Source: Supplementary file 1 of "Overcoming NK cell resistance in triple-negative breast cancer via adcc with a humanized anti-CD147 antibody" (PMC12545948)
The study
The authors test a humanized antibody against the surface protein CD147 (HuM6-1B9) on human breast cancer cell lines, asking how it affects killing of the cancer cells by primary natural killer (NK) cells from healthy donors.

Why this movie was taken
It is one of three live-cell movies of apoptosis. MDA-MB-231 triple-negative breast cancer cells were seeded overnight in a flat-bottom well, loaded with a caspase-3/7 activity dye (PhenoVue 505; green reports active caspase-3/7), then co-cultured with NK cells. The three conditions were no antibody (medium), HuM6-1B9 or control human IgG, 10 µg/mL in the related figure; the file does not say which one this is. Single panel, Operetta CLS high-content imager, 100× magnification. Cells appear in grey; the paper does not name the grey channel or say how NK cells are told from cancer cells in it. No clock or scale bar is printed; the related figure shows 0, 4 and 6 h, but the frame interval is not stated.

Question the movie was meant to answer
Does caspase-3/7 activity in the cancer cells change during co-culture with NK cells under this condition, and if so when and in how many cells?

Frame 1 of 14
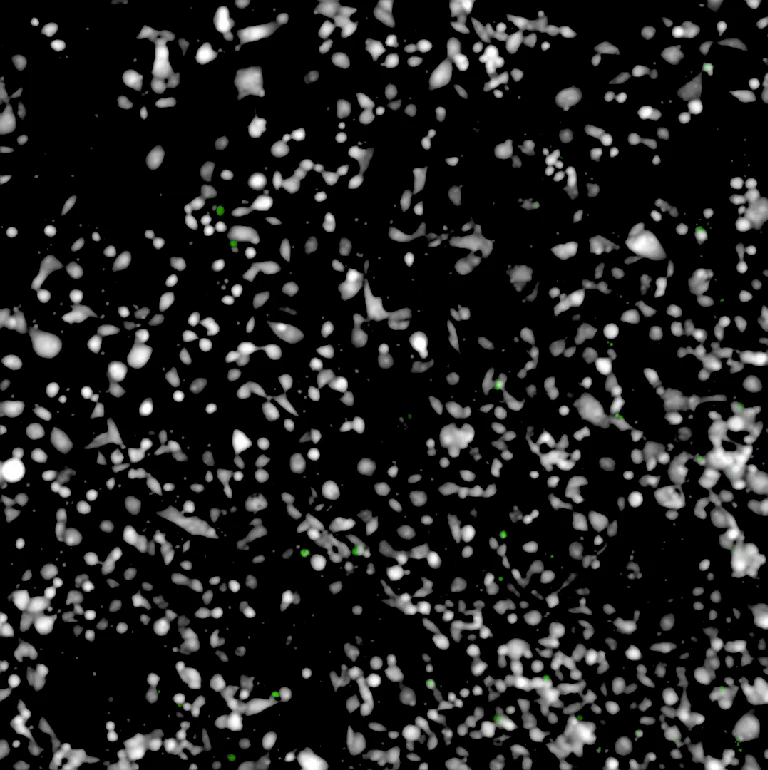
This is a killing assay in a dish, in which primary NK cells are placed among adherent MDA-MB-231 breast cancer cells. In other work, an NK cell forms a synapse with its target and releases perforin and granzymes, or engages death receptors. Either route can activate caspase-3 and -7, which dismantle the target and would switch on the dye. An antibody on CD147 could add killing through the NK Fc receptor CD16, or alter signalling by CD147 itself, which activated lymphocytes can also carry. The condition here is unknown, so the movie can show only whether and when caspases activate.

At the start, most cells show no caspase-3/7 activity. The larger, spread or elongated cells, some with processes, are probably cancer cells still attached to the substrate, while the many small, rounded cells are probably NK cells, although rounded cancer cells could look similar. Many small cells already lie against larger ones or in clumps, so contact is possible, but contact alone does not show a lytic synapse. About two dozen small spots carry caspase signal, several isolated and smaller than a spread cancer cell. These probably reflect background death, including dying NK cells or apoptotic fragments, rather than a wave of tumour killing.

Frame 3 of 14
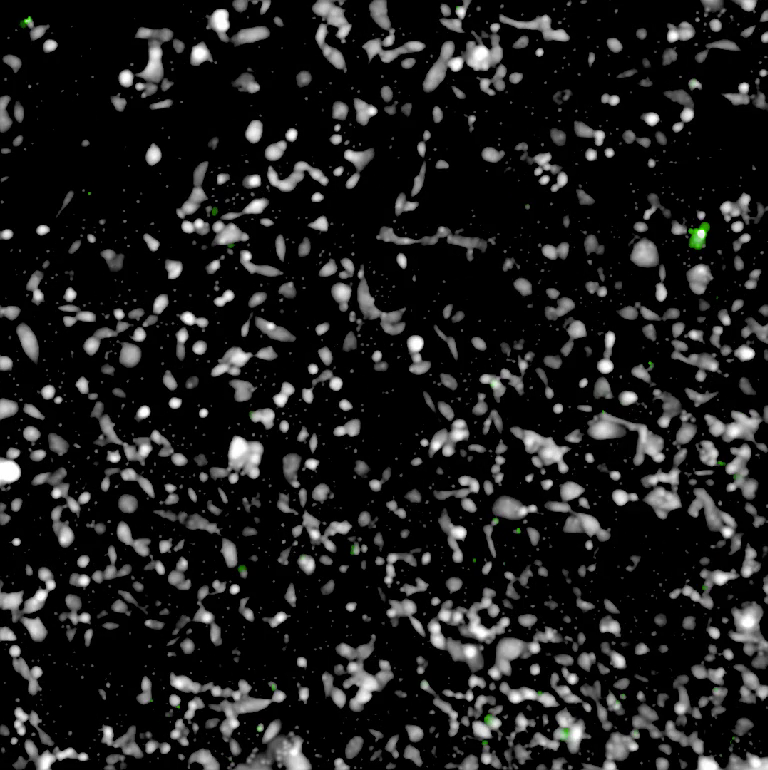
Caspase-3/7 activation is now strong in a few individual cells, while most of the population remains negative. The clearest case is on the right side of the upper half: only a small caspase spot sat there through frame 2, then by frame 3 a lobed, cell-sized body with a dense centre carries strong signal. In other systems effector caspases switch on abruptly once triggered, and the lobes would fit blebbing. It is probably a dying cancer cell, but an NK-tumour cluster could look the same, and no lytic hit is visible. Signal also appears at the upper-left corner, and beside a dense cell near the lower edge from frame 2.

Several starting spots persist or fade, so the total number of positive spots has not clearly risen, supporting background death for many of them. Small cells keep shifting and regrouping around larger ones, as searching NK cells would. Fine specks increase everywhere, even in cell-free areas, so they may be debris or a contrast change, and do not by themselves indicate apoptosis.

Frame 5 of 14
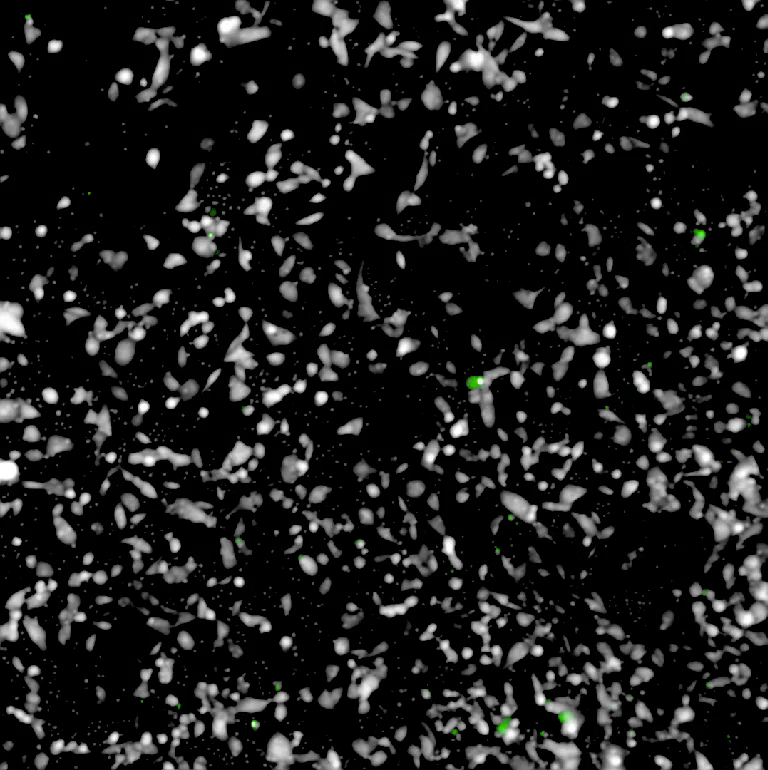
Caspase-3/7 activation is starting in single cells at different times, not spreading as a wave. Near the centre of the field, a weakly positive spot in a cell cluster brightens by frame 4. By frame 5 it is a rounded, strongly positive body beside a dense core, pressed against elongated, caspase-negative cells. This stepwise rise probably reflects the dye product building up as caspases cleave it. The body could be a cancer cell rounding up or ballooning as it dies, with an NK cell attached or its own condensed contents as the core, but a dying NK cell is not excluded.

The lobed cell that turned on by frame 3 loses about three quarters of its positive area and is compact by frame 5. That fits late apoptosis, with shrinkage, shed fragments or dye leaking through a failing membrane, although drift out of focus could contribute.

Two positive bodies near the lower edge persist and look stronger. The small spots come and go, and only about a third of those at frame 3 can be matched at frame 5, but their number hardly changes. Nearly all cells remain negative, so apoptosis is still sparse despite abundant contacts.

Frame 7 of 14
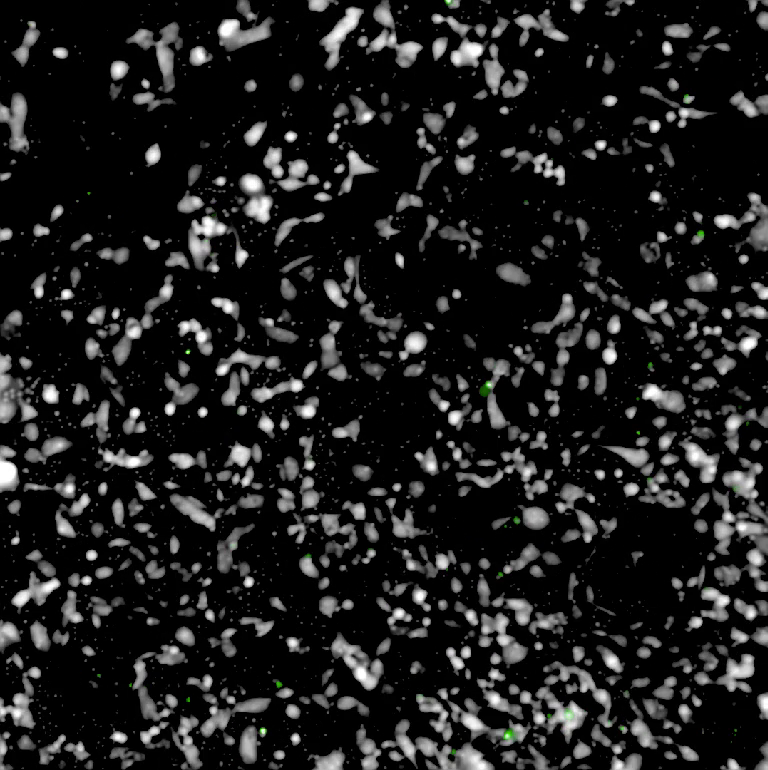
The large caspase-positive bodies are losing signal while small spots keep replacing one another. Total positive area falls by about a quarter from frame 5, although the number of spots stays a little over 30. The central body, strongest at frame 5, dims stepwise by frame 7 while its dense core and its elongated, caspase-negative neighbour remain, and the earlier lobed cell shrinks further to a compact spot. Both fit late apoptosis, with membrane failure and loss of dye. Bleaching is an unlikely main cause, because another compact spot near the lower edge brightens over the same frames. If signal is this transient, counting positive cells at one time would miss earlier deaths. Near the lower edge, one positive body is somewhat smaller but still strong, and the other is a thin ring over a dense cell cluster bright enough to mask dye, so its loss is uncertain.

Right of centre, an elongated cell, probably a cancer cell, becomes large and round without gaining caspase signal. Two small dense cells, possibly NK cells, lay against its end at frames 5 and 6 and are no longer seen there. It may be rounding for mitosis, detaching or reacting to the contact, so rounding alone is not evidence of killing. New spots, at the top edge and left of centre, are small and few, and show no wave of apoptosis.

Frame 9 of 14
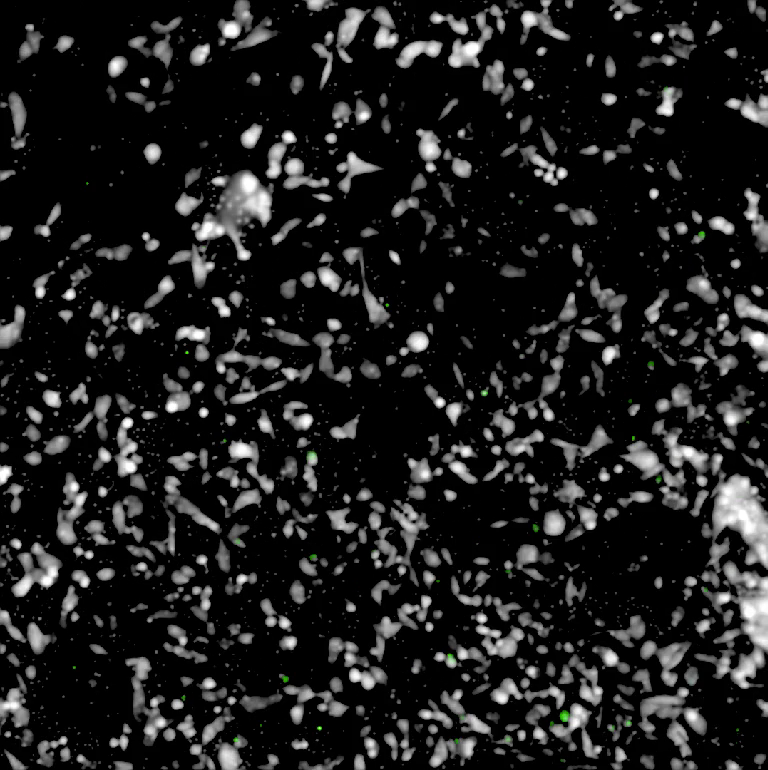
Caspase-3/7 activity still turns over cell by cell, with a few cells switching on as others fade. The central dying body loses its large, dim positive portion by frame 8 and leaves a compact spot that is smaller by frame 9, fitting shrinkage and loss of dye product. One of the two lower-edge bodies also collapses, to a small spot at frame 8 and almost nothing at frame 9. The other moves clear of its dense cluster and is strong at frames 8 and 9, so that cell still holds its dye. New signal strengthens on a small rounded cell left of centre and on one in a cluster near the lower edge; either could be an NK cell or a cancer cell.

The large rounded cell stays caspase-negative and has not visibly divided, so neither mitosis nor detachment is settled.

Large, dense masses appear at the right edge and over a cluster in the upper left. They may be piled-up or drifting NK-tumour aggregates, or a contrast error. They show almost no caspase signal, although dye in their brightest parts could be hidden, so they are not evidence of killing.

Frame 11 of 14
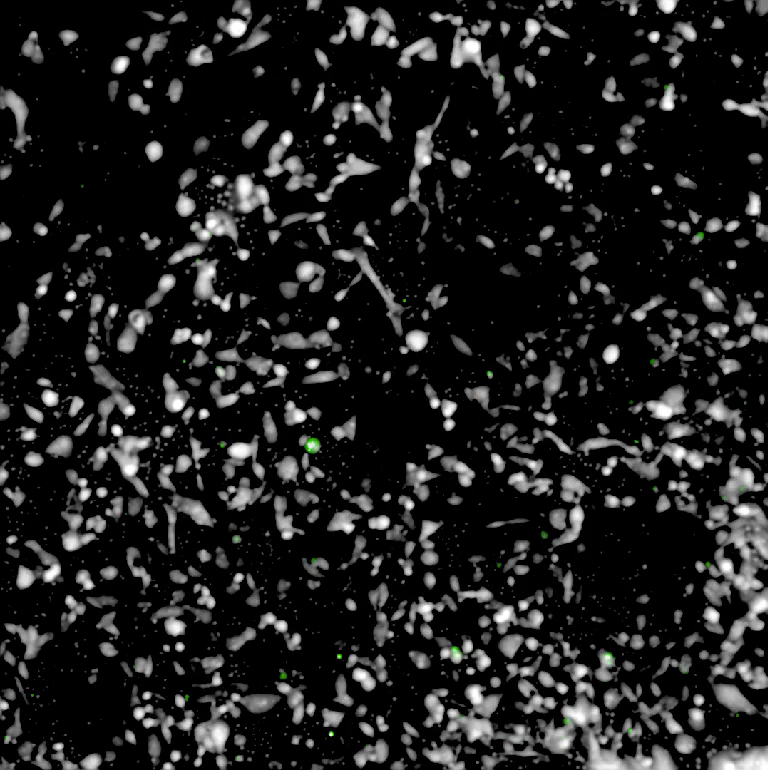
Effector caspases have switched on in another cell, again abruptly. In the lower right, a dense, rounded, caspase-negative cell at frame 9 has strong signal at the same place by frame 10; by frame 11 the signal is smaller over a dense core. The weakly positive cell left of centre also brightens sharply at frame 10, its positive area growing about fourfold, then holds its signal in a rim around a dense core, perhaps condensed contents or an attached NK cell. Neither cell can be assigned as cancer or NK.

The strong lower-edge body drops to a faint remnant among dense cells, from dye loss or renewed overlap, so turnover still keeps positives few.

Many probable cancer cells show no sign of death: one in the upper middle stretches into a long, caspase-negative spindle, and above it several separate cells line up and touch end to end. The large rounded cell keeps its size to frame 10, then shows roughly 40% less area at frame 11, with a hollowed side facing an approaching neighbour. It has no clear daughters and no caspase signal. It may be sliding under the neighbour, being engulfed, or losing its contents by a lytic route that does not need caspases.

The dense masses partly resolve into separate cells while others appear at the lower edge, so they were not stable killing sites.

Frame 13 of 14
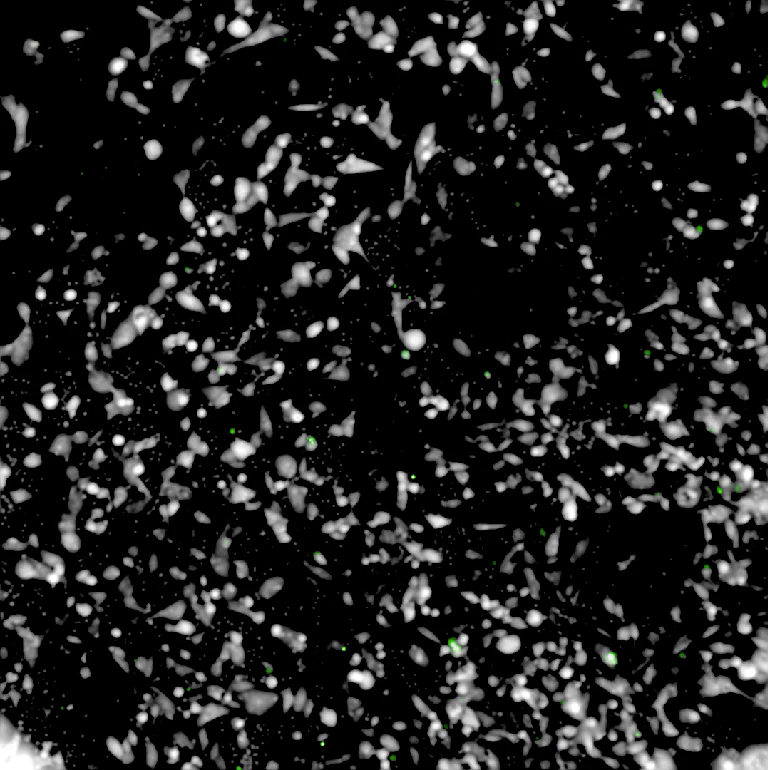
Caspase-3/7 activation remains scattered, with individual cells at different stages of death. The cell left of centre is fading: its bright rim shrinks at frame 12 and is weak and patchy by frame 13, repeating the earlier loss of signal. The positive cell in the lower right and one in the lower-edge cluster instead hold or gain signal around dense cores, so the time a cell stays positive varies. A cell partly in view at the upper right edge becomes strongly positive at frame 13. A small cell touching a large, round, negative cell near the centre turns faintly positive at frame 12 and clearly so at frame 13. It could be a dying NK cell or a fragment, and its neighbour shows no response.

The rounded cell right of centre is reduced to a thin crescent beside its dense neighbour at frame 12 and cannot be found at frame 13. It never showed caspase signal, so overlap, engulfment or caspase-independent loss all remain possible.

The long spindle, probably a cancer cell, remains caspase-negative. It thins by frame 12, then separates into a compact cell body and a piece beside the round cell, with specks between them. This probably reflects retraction of a migrating cell's tail, though two overlapping cells parting would look similar. The chain of cells above it breaks apart. These shape changes therefore read as motility rather than apoptosis, and most cells still show no caspase activity despite many contacts.

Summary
Primary NK cells share a dish with MDA-MB-231 cells. In other work, NK cells trigger caspase-3/7 in targets through granzymes or death receptors, and killing by an Fc-engineered anti-CD147 antibody depends on CD16 (PMC13342084). Here, at frame 1, about two dozen mostly small spots were already positive, probably background death or fragments. Cells then activated caspases singly and asynchronously: a lobed, cell-sized body right of the upper middle by frame 3, a central body rising over frames 4–5, a cell left of centre sharply at frame 10, another in the lower right at frame 10 and one at the upper right edge at frame 13. Signal often fell within a few frames, leaving compact remnants, as expected if late apoptotic cells shrink or lose dye. Bleaching is an unlikely main cause, because some compact spots kept their signal throughout, but focus drift or overlap with dense cells, which masks the dye, could add to the loss. The lower-right cell and one in the lower-edge cluster were still strong at frame 13. Most cells stayed negative, and probable cancer cells kept stretching and retracting despite many contacts with small, presumed NK cells. No wave of death appeared. Frame 14 repeats frame 13. The frame interval is unstated; the 13 distinct frames would be half an hour apart if they span the 6 h of the figure, but that is a guess.

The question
Caspase-3/7 activity does change in individual cells, with clear onsets at frames 3, 4–5, 10 and 13, but the population shows no sustained rise. At one fixed cut-off, positive spots number 30 at frame 1, 22–36 throughout and 36 at frame 13, in a field of roughly 430–490 cell bodies or clumps; total positive area is about the same at the end as at the start. Many spots are fragments, and transient signal means that counts at single times miss earlier deaths. The paper's other two movies, measured the same way, give a scale. One rises from 22 to 247 spots with about a 20-fold larger positive area, growing mainly after frame 5, so the dye and the imaging can reveal a wave of death. The other goes from 65 to 37, with about half as many isolated specks and a sparser field. This movie thus belongs with the low-killing pattern. Because the condition of each file is not stated and each is a single field, this does not by itself show what HuM6-1B9 does. NK and cancer cells are not separately marked, so none of the positive cells can be firmly called cancer cells, and no lytic hit is visible.

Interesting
First, positive cells differ in how long they hold signal: the central body faded over frames 5–9, whereas a compact spot right of the upper middle persisted to frame 13 after its lobed body shrank. In the high-death movie, one dying cell inflates large dye-filled balloons around a dense core, which pale and vanish within about three frames while the core stays. The central body here probably did the same on a smaller scale, so its core may be its own condensed contents rather than an NK cell. I am moderately sure of this; a membrane-impermeant DNA dye imaged alongside the caspase dye would test it.

Second, a probable cancer cell right of centre was touched by two small dense cells, rounded by frame 7, kept its size to frame 10, then shrank to a crescent by frame 12 and was lost at frame 13, all without caspase signal. It could have slipped under its neighbour, been engulfed, or been lysed by perforin without caspases, a death this dye would miss. Confidence is low, because identity could be lost in the crowd; a membrane-integrity dye and calcium imaging would separate these.

Third, several positive bodies are small. Some may be dying NK cells, perhaps through NK-on-NK killing if antibody is present, as seen with a CD38 antibody (PMC8234557). This is a guess; pre-labelled NK cells, NK-only wells and an Fc-silent antibody would test it.

